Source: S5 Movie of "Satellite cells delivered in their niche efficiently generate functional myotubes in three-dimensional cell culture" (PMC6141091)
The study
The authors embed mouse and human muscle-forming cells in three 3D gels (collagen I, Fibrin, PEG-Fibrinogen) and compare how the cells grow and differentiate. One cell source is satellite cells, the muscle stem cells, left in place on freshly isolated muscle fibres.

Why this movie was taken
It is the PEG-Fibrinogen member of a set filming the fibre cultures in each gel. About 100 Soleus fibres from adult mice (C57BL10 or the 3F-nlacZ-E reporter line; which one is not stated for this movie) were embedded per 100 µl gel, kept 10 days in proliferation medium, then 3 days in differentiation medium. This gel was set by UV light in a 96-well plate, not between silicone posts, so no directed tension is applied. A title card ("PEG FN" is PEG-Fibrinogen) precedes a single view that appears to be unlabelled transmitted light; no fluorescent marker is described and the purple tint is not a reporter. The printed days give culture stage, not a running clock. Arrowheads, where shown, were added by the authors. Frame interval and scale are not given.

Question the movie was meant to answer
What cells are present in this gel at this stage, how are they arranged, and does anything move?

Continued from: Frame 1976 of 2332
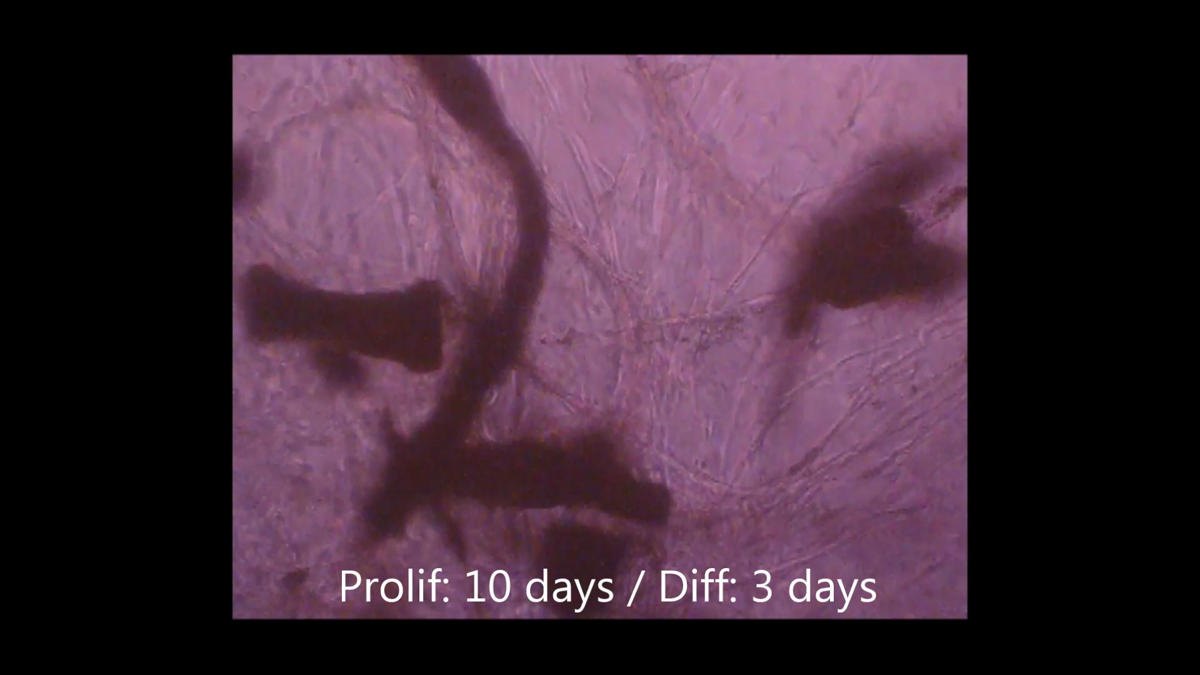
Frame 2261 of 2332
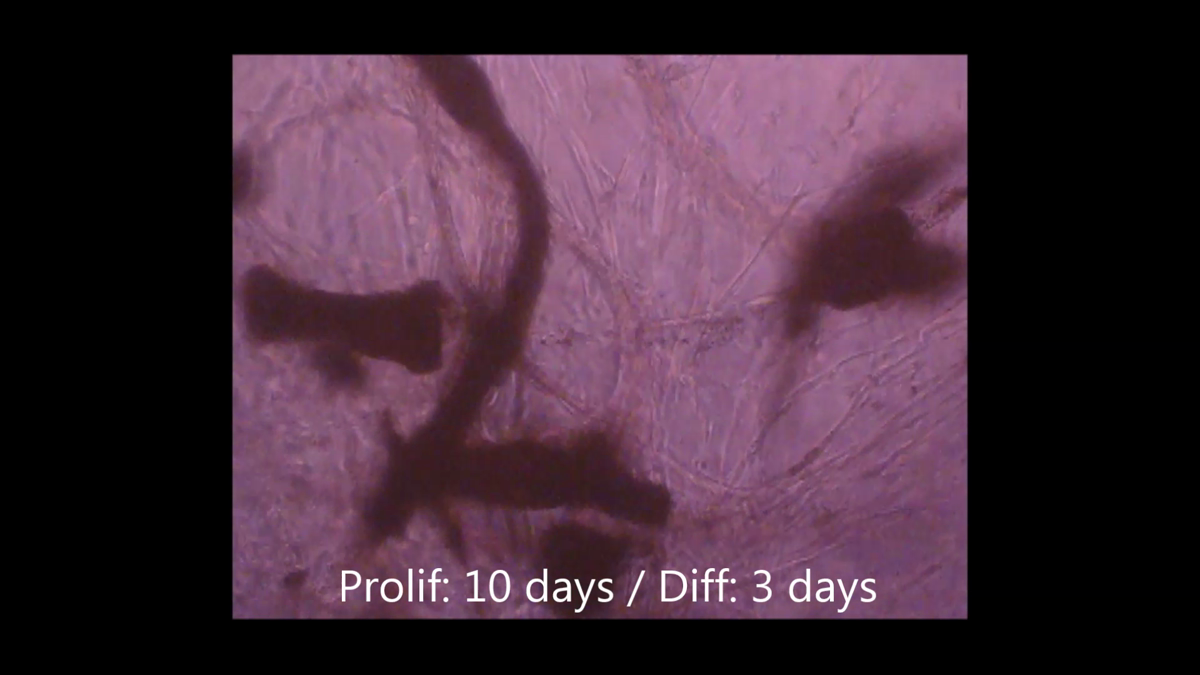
The curved, granular strand between the long fibre and the blunt-tipped body is contracting continuously: it straightens toward the chord between its anchors and bows out again at least 26 times in this stretch, every 8 to 12 frames as sampled. In the earlier takes the same strand worked in bouts with rest on either side, so its excitation varies over time, although the interval between takes is unknown. Repeated full recovery fits myotubes that clear calcium and relax after each twitch.

The pull reaches much of this corner of the culture. Cells on both sides converge on the strand, the fan near the blunt tip and the near edge of the blunt-tipped body move in step, and so does the arched strand bordering the pocket on the far side of the long fibre. Contraction is therefore coupled across the scaffold, probably mechanically through fibres and gel, though shared excitation could also synchronise cells.

Further out, movement fades around the clump. Some cells in the sweep follow smooth curves, cross or run alongside one another, so not every cell is a taut cable. No cell crawls to a new position.

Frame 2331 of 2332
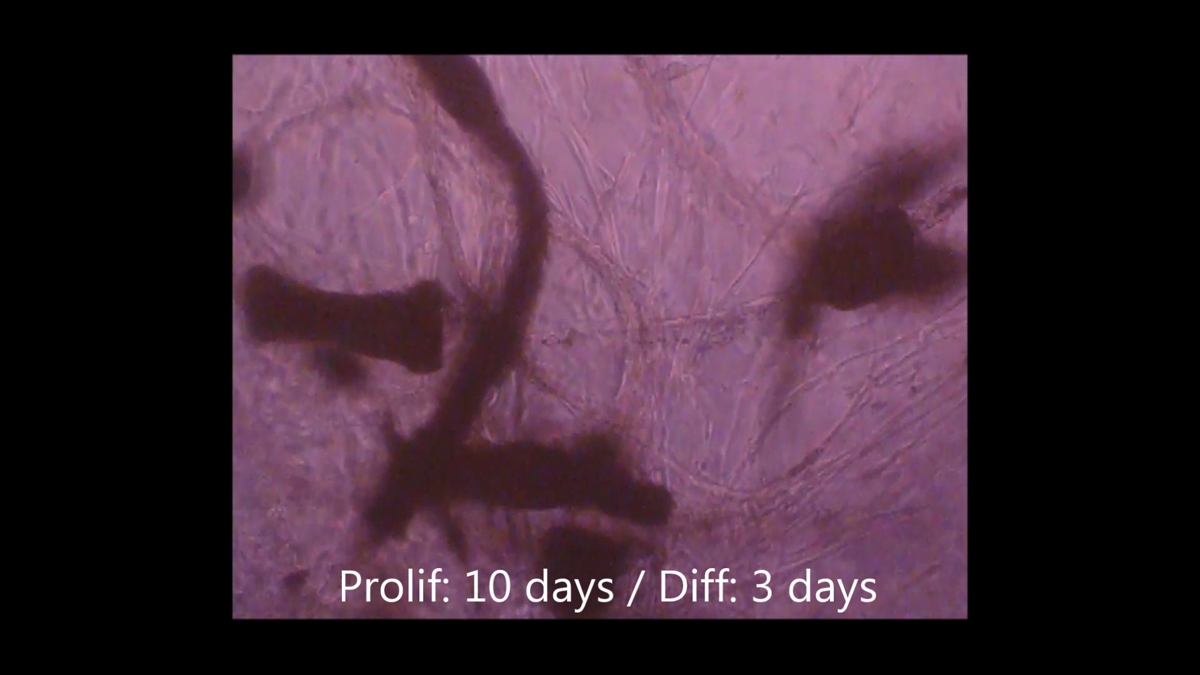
The culture ends the movie still contracting: the curved, granular strand that arcs from the outer side of the long fibre's bend past the beaded row to the blunt-tipped body keeps straightening and bowing out with undiminished strength, and the fan near the blunt tip and the strand at the pocket's edge keep moving in step. What looks like a passive cable between two remnants is therefore a working one, probably a bundle of myotubes with attached cells and matrix.

Overall, slender cells, probably largely satellite cell progeny, have colonised some thickness of PEG-Fibrinogen and aligned locally along and between fibre remnants without imposed tension. Some have become functional muscle: rhythmic, reversible contractions appear in separate groups, some in bouts and some sustained, and they pull on neighbours, gel and remnants. Not every slender cell contracts by itself, so myoblasts, immature myotubes and fibroblast-like cells may be mixed among them. Without visible nuclei or striations, fusion is inferred from function. No cell migrated or divided in any take.

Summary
Satellite cells normally rest on muscle fibres. Once activated they leave, divide as myoblasts and, when growth factors fall, fuse into myotubes; this sequence is known from other work. The movie shows only its late outcome, after 10 days of proliferation and 3 of differentiation. The title occupies the opening, and the culture is visible before frame 96.

Slender cells, probably largely satellite cell progeny, have spread through PEG-Fibrinogen around thick, opaque bodies, probably surviving or hypercontracted fibres. Cells gather along and between these bodies, while elsewhere they cross at many angles, so guidance seems local. Different focal levels show them at several depths.

Some of these cells contract. In the first field (96–576), marked cells beside the long fibre fire a burst (177–213), and a strand and a looser cluster twitch on their own rhythms. In its overlapping neighbour (606–1296), a curved, granular strand contracts in bouts, about 741–981 and 1153–1277. Two further, unmatched fields show faint tugs on a band (1316–1406) and sustained twitching of slender cells (1431–1946). The neighbour then returns, turned by about half a turn (1976–2331), with the same strand contracting continuously. Changes of scene are dissolves. I saw no migration or division.

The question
The movie answers this largely. Abundant elongated cells, some rounded cells and opaque fibre-like bodies are present (frames 381, 1096, 1431 and 2331), arranged as strands linking the bodies, fans near their tips and arched webs in their corners, without one overall direction.

Some things clearly move: strands and slender cells shorten and return, repeatedly, while distant parts of the same field stay still. This is strong evidence for functional myotubes, formed without imposed tension. The contractions come in separate groups with different timing, and they tug neighbours, gel and fibre remnants, which are probably passive.

Identity is settled only in part. Nuclei and striations are not visible, so fusion is inferred from function, and cells that do not twitch could be myoblasts, immature myotubes or fibroblast-like cells. Many twitches recur every 8 to 12 frames as sampled, but the frame interval is unknown and the sampling was coarse, so true rates cannot be given.

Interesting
The curved, granular strand starts abruptly at frame 741, at first hardly relaxes between twitches, then stops near 981, yet contracts without pause after 1976. I am confident of the movement and fairly unsure of its cause. Bouts of action potentials, calcium release that waxes and wanes, or fatigue and recovery could explain it. Calcium imaging with a sodium channel blocker such as tetrodotoxin would separate electrical from internal calcium drive.

In that last take, the strand, the fan by the blunt tip and the pocket's edge move in step (1985–2331), while elsewhere groups twitch independently. Mechanical coupling through fibres and gel is likely, but shared excitation is possible. Cutting the strand with a laser should stop its neighbours if they are merely pulled; calcium imaging would show which cells fire.

A nearly parallel-sided band continues in line with a ragged fibre tip (1316–1406) and is tugged faintly along its length. It could be a basal lamina sleeve refilled by satellite cell progeny, or a cable of myotubes. My confidence is low. Laminin and collagen IV staining, with myosin heavy chain and nuclear labels, would decide.

